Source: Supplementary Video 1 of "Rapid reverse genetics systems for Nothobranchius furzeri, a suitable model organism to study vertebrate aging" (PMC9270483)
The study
The authors work on CRISPR/Cas9 methods for knocking out genes and inserting fluorescent reporters in the African turquoise killifish (N. furzeri, GRZ strain), examining the injected (F0) generation directly, without crossing.

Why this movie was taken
It is part of the test of the reporter knock-in method, here aimed at hba (hemoglobin embryonic subunit alpha), a gene used in zebrafish as a marker for erythrocytes. One-cell-stage embryos were injected with Cas9 mRNA, an sgRNA against the hba 5' UTR, an sgRNA against the donor plasmid, and the donor plasmid carrying an hsp70 basal promoter and GFP. GFP (green) is meant to report cells expressing hba. The movie is a single panel, a time-lapse of a living embryo with green fluorescence over a grey transmitted-light image. The matching still figure is at 8 days post-fertilization; the movie's own stage is not stated. Frame interval and scale are not given; there is no clock or scale bar in the frames shown.

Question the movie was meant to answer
Where are the GFP-positive cells in the living embryo, and what do they do over time?

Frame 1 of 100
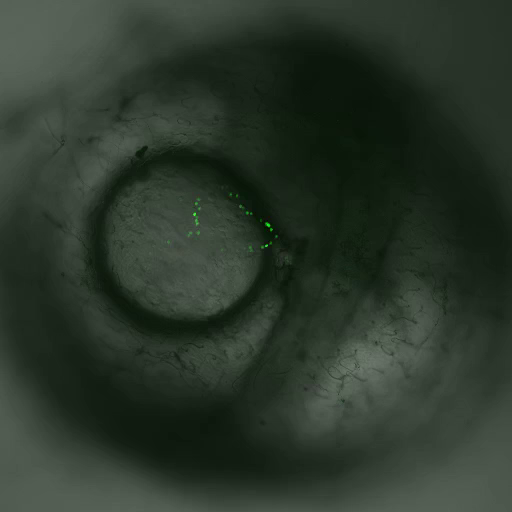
This is a turquoise killifish embryo still inside its chorion, whose surface filaments appear as fine curls. The large round body with a dark rim is probably an oil droplet in the yolk, and the shaded band with branched pigment cells beside it is probably part of the embryo. In teleost embryos generally, the heart drives primitive erythrocytes through the body and across the yolk in thin-walled vessels, where blood can exchange gas before gills work. These red cells are packed with embryonic hemoglobin, to which hba contributes the alpha subunit.

The experiment asks whether Cas9 cutting at the hba 5' UTR and in the donor plasmid lets the hsp70-GFP cassette insert there, so that nearby hba regulatory elements switch GFP on in erythrocytes. In injected F0 animals, insertion is usually mosaic, so only some red cells may be labelled.

Here, GFP marks small, separate round cells, strung nearly single file along a curve at the droplet's edge and in a shorter row across it, while most other tissue lacks clear signal. That arrangement fits blood cells confined to narrow yolk vessels, though no vessel wall is resolved. One frame cannot show flow; cells changing position along these same paths would support circulation, whereas fixed positions would suggest stationary or vessel-lining cells.

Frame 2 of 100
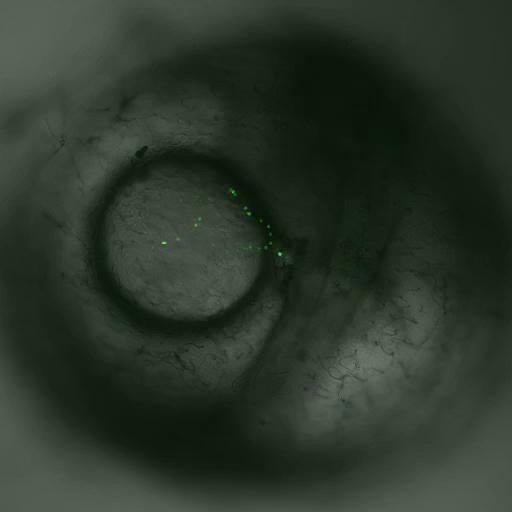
The labelled cells are being carried through the embryo, which is what erythrocytes in circulation should do. Between the two frames nearly every GFP-positive cell changes place while the droplet, pigment cells and chorion filaments stay still, so the embryo itself has not shifted. The cells still trace the same route, along the droplet's edge and around a sharp turn back over it, which argues for a fixed vessel with cells passing through and against labelled vessel-lining cells.

The crowded row over the droplet has thinned to a few cells, and one bright cell now sits just outside the turn, toward the embryo. Uneven spacing probably reflects pulsed flow plus unlabelled red cells mixed in, as mosaic insertion would give. One cell over the droplet looks stretched, perhaps because it moved during the exposure or scan. The cells look too alike to match individually, so flow direction and speed remain unknown.

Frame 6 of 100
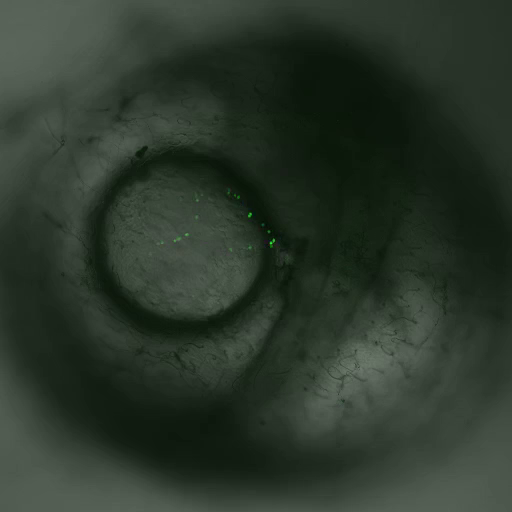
The labelled erythrocytes are moving through a branching vessel network on the yolk, with more routes than the single looped vessel I described earlier. Over the droplet, cells line up in a short column and then, in later frames, along an oblique row near the column's lower end. Different cells keep reappearing on these tracks, so the paths are probably fixed vessels that join, although their walls remain invisible.

The edge track and the row crossing the droplet still meet beside the embryo. What I called a sharp turn could equally be a junction where vessels merge or split. Cells bunch there, then become sparser by the current frame, as would happen if labelled cells arrived in irregular groups. Slowing at a bend or junction is another possibility.

In other teleost embryos, yolk vessels return blood to the heart, but flow direction cannot be assigned here because the cells move too far between frames to follow individually.

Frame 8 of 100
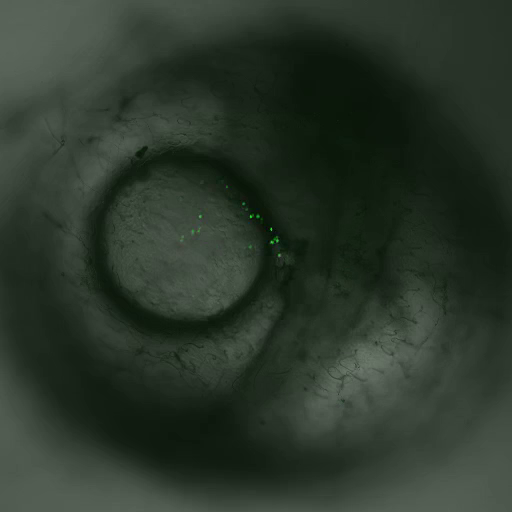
The erythrocytes keep streaming along the same routes, but one labelled cell seems to have stopped. On the row crossing the droplet, a dim GFP-positive cell sits at the same spot just inside the rim in all three frames, while others around it change place. It may be an erythrocyte stuck in a slow branch or against the vessel wall, or a fixed cell expressing GFP. Successive cells caught at the same place would look identical.

Along the droplet's edge, small groups appear progressively nearer the junction, which hints at flow toward it. Interchangeable cells make that provisional. The junction stays crowded, and in the last two frames a labelled cell lies just past it, beside the embryo, so a vessel probably continues there.

Over the droplet, the oblique row nearly empties and then refills closer to the column's lower end, supporting the idea that these two paths join. Such gaps fit unevenly spaced labelled cells among unlabelled ones, so they need not mean flow stopped.

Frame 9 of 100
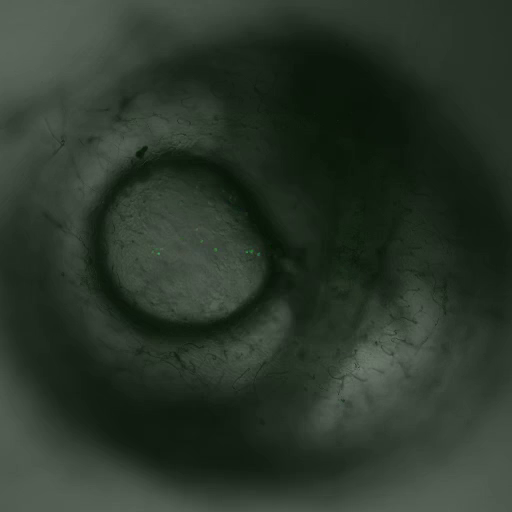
The yolk itself has now moved. The droplet, round until now, is flattened and drawn slightly to a blunt point where it meets the embryo, and the yolk beside it has a new, rounded border, while the filaments and dark spot around the outside hold their places. Something inside the chorion is therefore pushing or pulling. A trunk twitch could do this, and so could a contraction of the yolk's surface layer, which makes rhythmic waves in other teleost embryos such as medaka. One step cannot separate them, or rule out a gap in the recording.

Bright erythrocytes have disappeared from the droplet's edge and the junction, and those remaining lie in loose groups across the droplet. Flow, compression of the vessels, or cells shifting out of focus could each explain this, so it is not evidence that circulation stopped. The apparently stalled cell's position now falls among a small cluster, so I can no longer identify it.

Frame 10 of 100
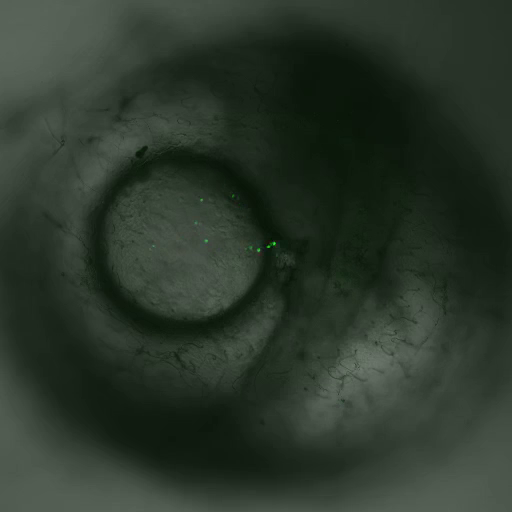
The yolk has sprung back almost at once. The droplet is rounder and its blunt point has gone, as expected of a liquid droplet pulled round by surface tension once a local force eases. The yolk border beside it has returned to nearly its earlier place, and the textured tissue next to the junction, which the movement had displaced and blurred, is back where it lay before. The force was therefore brief and left little lasting change, as a trunk twitch that relaxes to its former posture would. A short yolk-surface contraction still fits.

Bright erythrocytes are back at the junction, with a short chain crossing the droplet's rim toward the embryo, so this route stayed open or reopened quickly. The chain lies just beyond where a small group sat inside the rim, but the cells cannot be matched and the tissue itself moved, so this says nothing firm about flow direction. Others again lie scattered along the column over the droplet, so that path also survived the deformation.

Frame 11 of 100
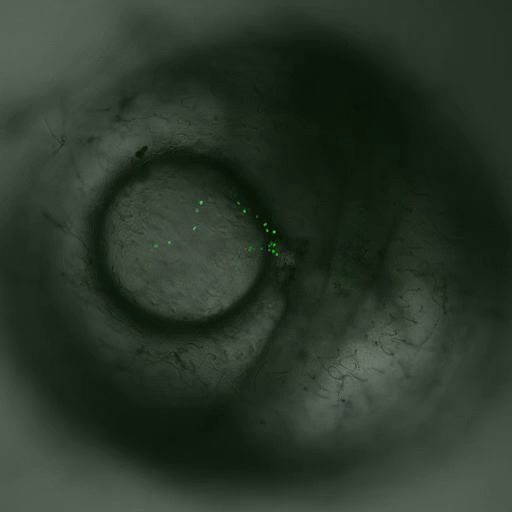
Circulation along the droplet's edge has resumed or come back into view. A chain of bright erythrocytes now fills this track, which held almost none in the previous frame, and ends in a crowd at the junction. The droplet, yolk border and textured patch have barely moved, so refocusing alone is a weak explanation. A batch of labelled cells arriving with the flow, perhaps released as the deformation eased, fits better. The cells run single file, then lie two or more abreast near the junction, so the vessel probably widens there or several branches meet.

Over the droplet, erythrocytes trace the column and then the oblique row as nearly one curve, strengthening the case that these paths connect.

The dim cell just inside the rim is recognisable again, in the same place in both frames while brighter neighbours changed. Having apparently kept its place through the yolk movement, it is more likely a lodged erythrocyte or fixed GFP-positive cell than a succession of passing ones.

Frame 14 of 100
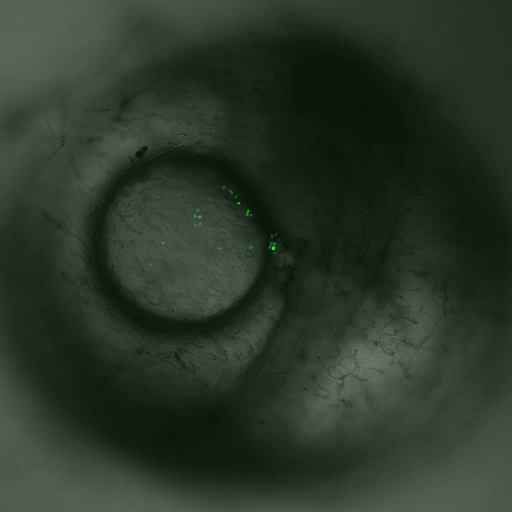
Blood keeps circulating through the same yolk vessels while the yolk rests again in the shape it had before the disturbance. The droplet is round, and the yolk border and textured patch hold the places they occupied at the start, so the movement was a brief excursion with full recoil. That suits a short twitch; a passing yolk-surface contraction would also leave no trace.

Along the droplet's edge, labelled erythrocytes appear at the far end of the track while its middle empties, leaving a gap before the junction. One batch could be draining into the junction as another enters behind it, or cells could be moving the opposite way. My earlier hint of flow toward the junction is therefore no stronger.

Over the droplet, the column thins to one bright cell, then refills as the oblique row loses its bright cells, consistent with separate groups passing through. The dim GFP-positive signal inside the rim persists throughout, sometimes as a close pair, further supporting lodged or fixed cells there.

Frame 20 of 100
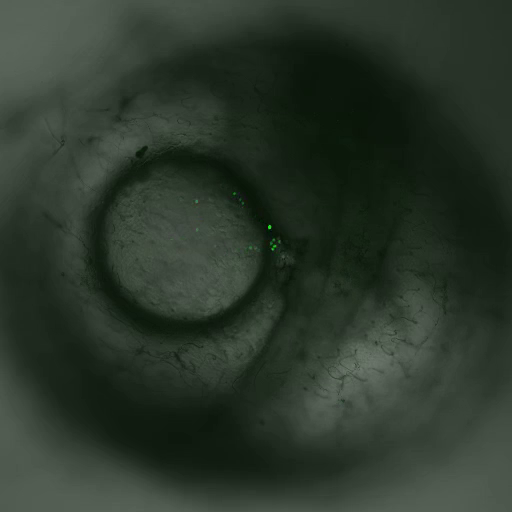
Circulation is now uneven across the network: labelled erythrocytes keep supplying the edge track and junction, while the vessels over the droplet carry fewer and fewer. The column and oblique row hold bright clusters at first, then only one or two mostly dim cells. The droplet and yolk border stay put, so deformation is not the cause. Labelled cells are probably arriving there less often among unlabelled ones, though reduced flow in that branch is possible.

The gap along the edge track fills at once, and single cells twice appear just beyond the junction, over the textured tissue beside the embryo. A batch advancing toward the embryo would do this, but so would new cells entering from the embryo side, so the direction along the edge stays open.

A few cells also appear between the column's upper end and the edge track, so these may be one arching route. The dim signal inside the rim remains fixed as the traffic changes.

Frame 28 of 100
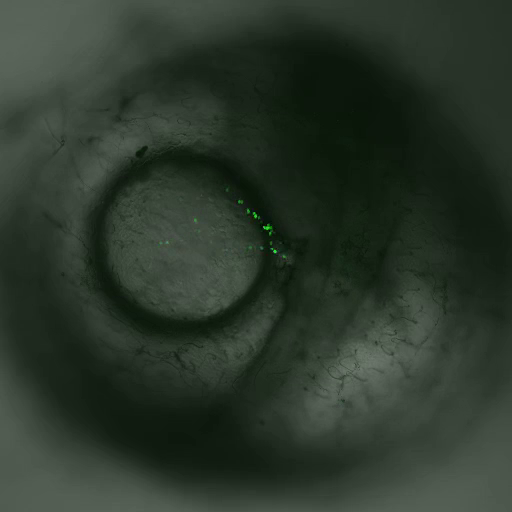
Erythrocytes again supply both parts of the yolk network, so the decline over the droplet that I described was temporary. Bright cells return to the oblique row almost at once, then cluster near the column's upper end, then spread along both paths before thinning to a few dim cells. With the droplet and yolk border still, this waxing and waning fits irregular batches of labelled cells carried among unlabelled ones better than a lasting loss of flow in that branch.

The edge track never empties, and by the current frame its erythrocytes are packed tightly, partly overlapping, just before the junction. A dense batch arriving is one explanation; brief slowing or backing-up where vessels meet is another. Labelled cells repeatedly appear over the textured tissue beyond the junction, so the route toward the embryo remains open, though flow direction is still inferred.

Inside the rim, the dim GFP-positive signal keeps its place while nearby cells change, still favouring a lodged or fixed cell.

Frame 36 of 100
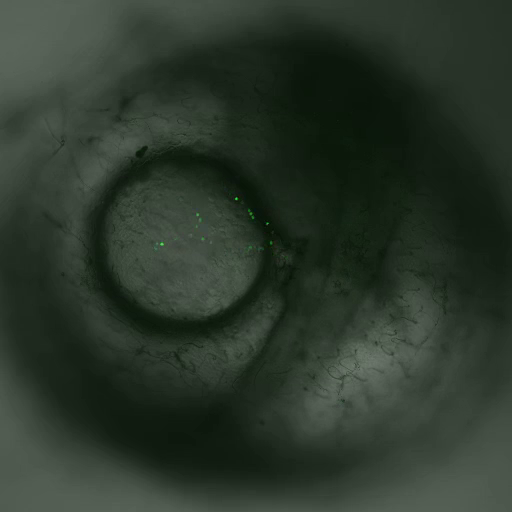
The packed erythrocytes just before the junction were a passing crowd, not a lasting blockage. They have dispersed by the next frame, and the edge track then carries loosely spaced cells while the junction repeatedly fills and thins. The droplet and yolk border hold still, so changing traffic explains this better than tissue movement. Irregular batches of labelled cells remain the likeliest cause, with brief slowing still possible.

Over the droplet, erythrocytes again trace the column and oblique row. At times a few also lie between the column's lower end and the rim, in line with the dim cells beside the junction. A vessel probably crosses there too, making the network a mesh with alternative routes, although unresolved walls leave the connections uncertain.

One dim GFP-positive spot inside the rim keeps its place, but equally dim neighbours come and go. Dimness alone therefore does not mark a fixed cell; some may be circulating erythrocytes slightly out of focus. Flow direction remains unresolved.

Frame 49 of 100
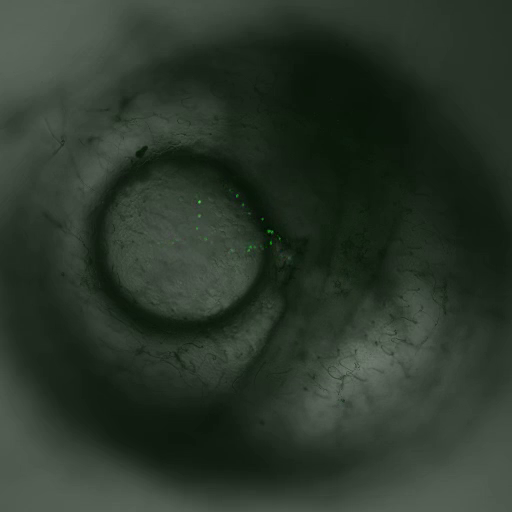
The yolk vessels keep carrying erythrocytes, but the edge track and the paths over the droplet do not fill together. The edge track swings from a continuous chain to scattered cells and back to tight clusters at the junction, while the column and oblique row hold a few bright cells, nearly empty, then regain three spaced cells in the column. The droplet stays still, so these are probably separate parallel branches drawing uneven shares of labelled cells; that weakens my idea of one arching route, though a long lag along a single route could look similar.

At the oblique row's outer end, bright erythrocytes turn up repeatedly at nearly the same place, but the place is clear of bright cells in between, so they are passing cells rather than one that lodged. By contrast, the GFP-positive spot inside the rim persists as brighter cells gather beside it, as expected of a lodged or fixed cell. Labelled cells still reach the textured tissue beyond the junction.

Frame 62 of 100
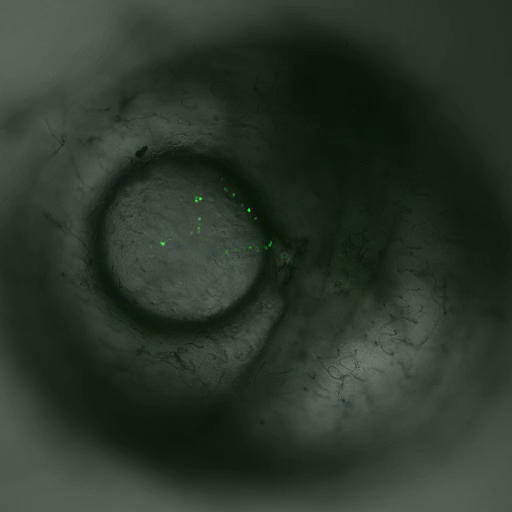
Erythrocytes cross the droplet so quickly that views a few frames apart cannot give their order, but the last consecutive frames offer a hint. Both paths nearly empty, then a tight group lies along the oblique row, and one frame later that group has gone while a cluster sits at the column's upper end. This fits a batch running from the row into the column, though the cells cannot be matched.

Bright erythrocytes turn up repeatedly near the row's outer end, but the place is empty once in between. That argues against one lodged cell; a slow bend, or a vessel turning out of focus there, is more likely. The GFP-positive spot inside the rim persists even then, so it remains the better candidate for a lodged or fixed cell.

The edge track stays populated while the droplet paths empty, supporting uneven sharing between branches. The yolk holds still, and labelled cells still reach the textured tissue.

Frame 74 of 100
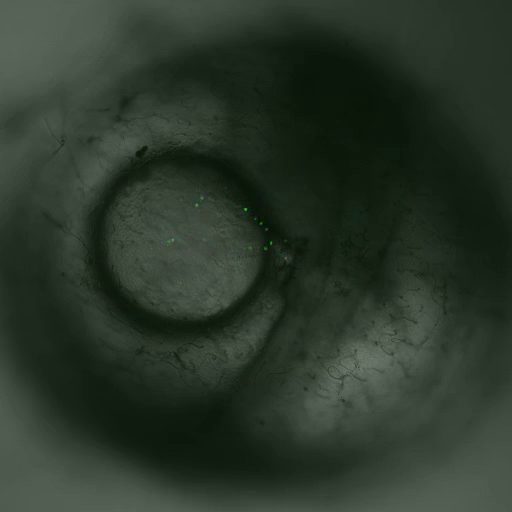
Labelled erythrocytes keep passing along the droplet's edge in changing groups, but their direction there is still open. They first form groups partway along the track, then a nearly continuous chain reaching the junction, then a bright cluster at the junction and over the textured tissue beside the embryo. Batches draining toward the embryo could give this sequence, but the whole track can turn over between these views, so it does not establish a direction.

Over the droplet, the order is more informative. Several times a group at the oblique row's outer end is followed one frame later by bright cells high in the column. This repeats the row-to-column order, although some cells were already in the column on one of these occasions.

The GFP-positive spot inside the rim stays put throughout. The yolk is also still, so deformation is not driving these changes in traffic.

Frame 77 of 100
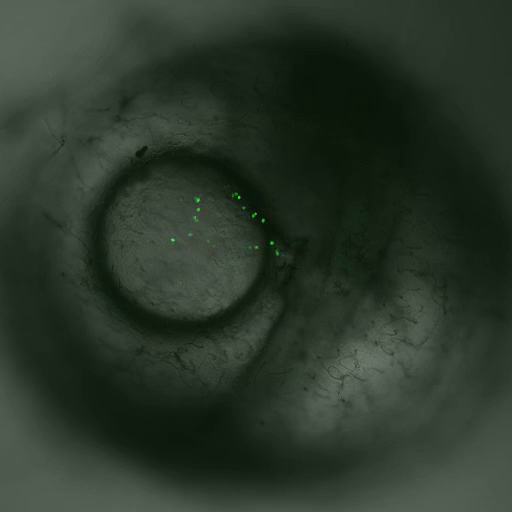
Labelled erythrocytes seem to enter the droplet's vessels from the oblique row's outer end. The paths over the droplet fall to about one bright cell in the column; next a cluster sits at the row's outer end while the column holds only a dim pair; one frame later the column is full. The simplest reading is that the cluster ran along the row into the column, covering that distance within about one frame, which is too fast to follow single cells.

The edge track likewise goes from a few cells to a packed chain running past the junction, then to groups farther back with a gap before it. That could be drainage toward the embryo with a new batch behind, or movement the other way. Both routes refill within a frame of each other, so a shared upstream supply is possible.

At the junction, a GFP-positive cell occupies one place in all these frames, as it has in nearly every view since the start, though passing cells often hid it. The dim spot inside the rim also persists. Both are probably lodged or fixed cells. The yolk stays still.

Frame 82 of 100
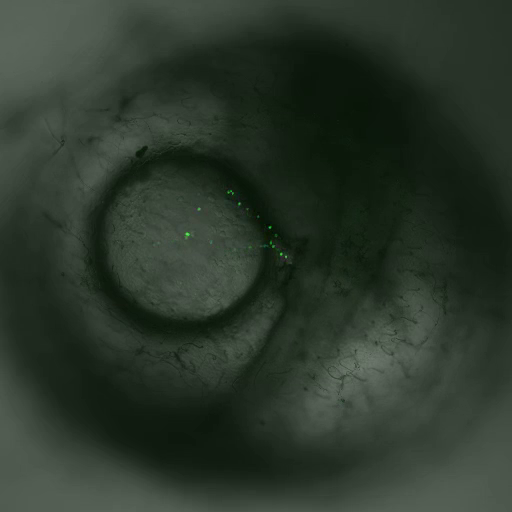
The vessels over the droplet now carry few labelled erythrocytes while the edge track stays well supplied, so the branches still share these cells unevenly. The full column empties to a pair, then to one cell, and a bright pair reappears high in it. Then two cells lie in the oblique row with the column empty, and one frame later a bright cluster sits where the row meets the column's lower end. That is again what flow from row into column would give.

A connecting vessel between the junction and the column's foot now reveals its direction. A dim erythrocyte near the junction lies closer and closer to the column's foot in the first frames, moving about a tenth of the droplet's width per frame. This branch is slow enough to follow, and it carries blood away from the junction, across the droplet. The junction is therefore not simply an outlet to the embryo.

At the junction, erythrocytes twice bunch up, then lie strung out over the textured tissue in the next frame; these cells could be leaving for the embryo or arriving from it. One junction cell and the spot inside the rim keep their places throughout. The yolk stays still.

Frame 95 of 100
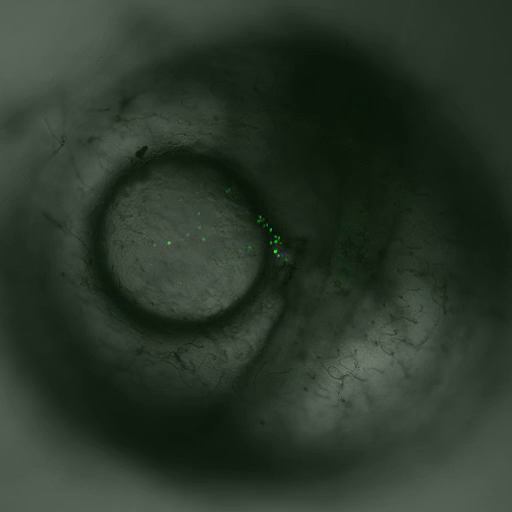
The yolk circulation keeps running and again supplies both branches, so the shortage of labelled erythrocytes over the droplet was another passing gap. The column thins to a dim pair, refills with several spaced cells, and then a bright pair lies at the oblique row's outer end. In the next frame that pair is replaced by bright cells high in the column, and a second group does the same soon after. This again favours row-to-column flow, with each crossing taking about a frame, although single cells still cannot be matched.

Along the droplet's edge, a chain spanning the track is followed by a crowd at the junction with the far end nearly empty. Drainage toward the embryo would do this, but the direction there remains unproven.

Two GFP-positive cells, one at the junction and one inside the rim, stay put throughout while their neighbours change. That makes repeated passing cells unlikely at the junction; they are probably lodged erythrocytes or stationary GFP-expressing cells. The dim cells linking the junction with the column's foot come and go, consistent with intermittent traffic there. The yolk stays still.

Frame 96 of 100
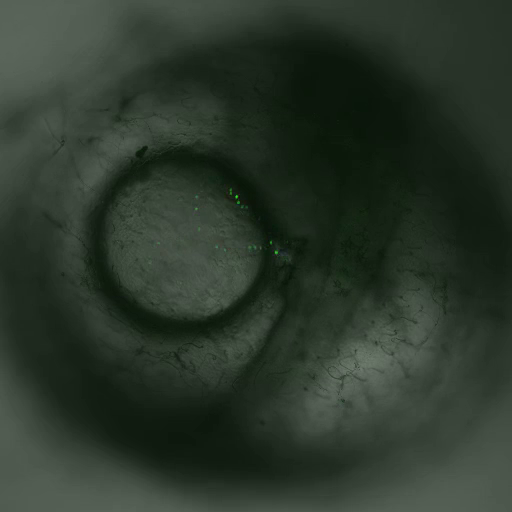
The erythrocytes crowded along the droplet's edge have cleared from the junction within one frame, while a group of about six now occupies the track's far end, where only a dim pair lay before. One batch may have drained toward the embryo as another entered behind it. However, few labelled cells appear over the textured tissue, and backward movement would look much the same.

With the crowd gone, the bright junction cell is still in place, and so is the dim cell inside the rim. Both therefore seem held against traffic or fixed, rather than part of the flow.

Dim erythrocytes now line up in single file across the droplet from the junction, marking the connecting vessel that feeds the column's foot, probably slightly out of focus. Meanwhile the oblique row loses its bright cells and the column keeps a few dim ones. The yolk is still, so flow explains the change.

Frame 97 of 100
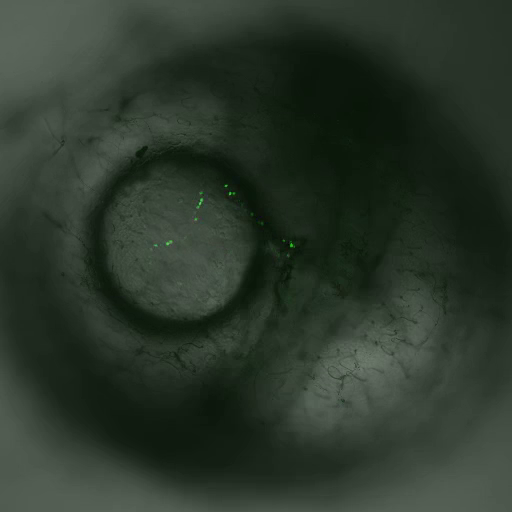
The yolk and neighbouring embryonic tissue have moved again, ending the long rest since the first disturbance, and this time in the opposite direction. The first movement drew the droplet and yolk border out toward the embryo; now the droplet is flattened on its embryo-facing side and the textured tissue beside it is pushed toward the droplet. The curved yolk border has largely lost its sharp edge, and darker, probably pigmented tissue has come into view beside the junction, while the chorion filaments stay put. Because the change is concentrated next to the embryo and has reversed in sense, a trunk twitch seems likelier than a yolk-surface contraction, though one step cannot settle it.

Erythrocytes still occupy the column as a bright chain, and others lie at the oblique row's outer end, so the deformation has not emptied these vessels. The file crossing toward the junction has vanished, along with the persistent spot inside the rim, perhaps through defocus or compression. A bright GFP-positive cell now sits farther into the embryo-side tissue. It could be the stationary junction cell carried with that tissue, or a newcomer.

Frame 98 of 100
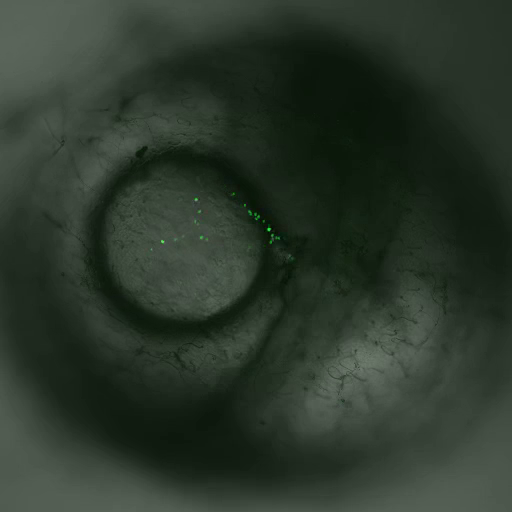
The embryo-side tissue has recoiled almost at once. The curved yolk border is sharp again and the droplet has regained its rounded outline, so the force behind the last movement was brief. The first disturbance ended in the same way, within about one frame. A trunk twitch that relaxes back to a preferred posture fits both; a passing yolk-surface contraction is still possible.

Circulation continued through the movement. The group of erythrocytes at the edge track's far end is replaced by a dense chain reaching the junction. A batch may have advanced along the track, although the tissue shift could also have brought cells into focus. Over the droplet, scattered cells lie around the column's lower end and along the oblique row, so both vessels stayed open.

A faint GFP-positive spot is visible again inside the rim, so defocus or displacement probably hid it. The bright cell deeper in the embryo-side tissue is gone. A bright cell lies back near the junction, but among this crowd I cannot tell whether it is the stationary one.

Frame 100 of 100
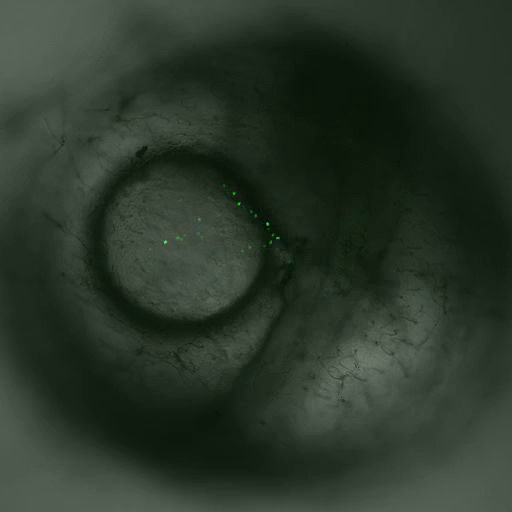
The erythrocytes keep circulating normally after the twitch-like movement, and the yolk border and droplet have settled at rest. Along the droplet's edge, the dense chain loosens, with cells bunched at the junction in between, and then a more evenly spaced file fills the track; the direction there is still not settled. Over the droplet, a tight trio in the column appears one frame after bright cells lay at the oblique row's outer end, in keeping with row-to-column flow, and several new cells then occupy the row. A short file also crosses the rim at the junction, where the connecting vessel leaves for the column's foot.

Two GFP-positive cells, one at the junction and one inside the rim, hold their places in all three views, so I can now resolve my last doubt: the junction signal is back where it was before the movement. They are probably lodged or fixed cells.

Overall, most labelled cells behave as circulating erythrocytes, as expected of an hba reporter, although the movie cannot itself confirm correct insertion.

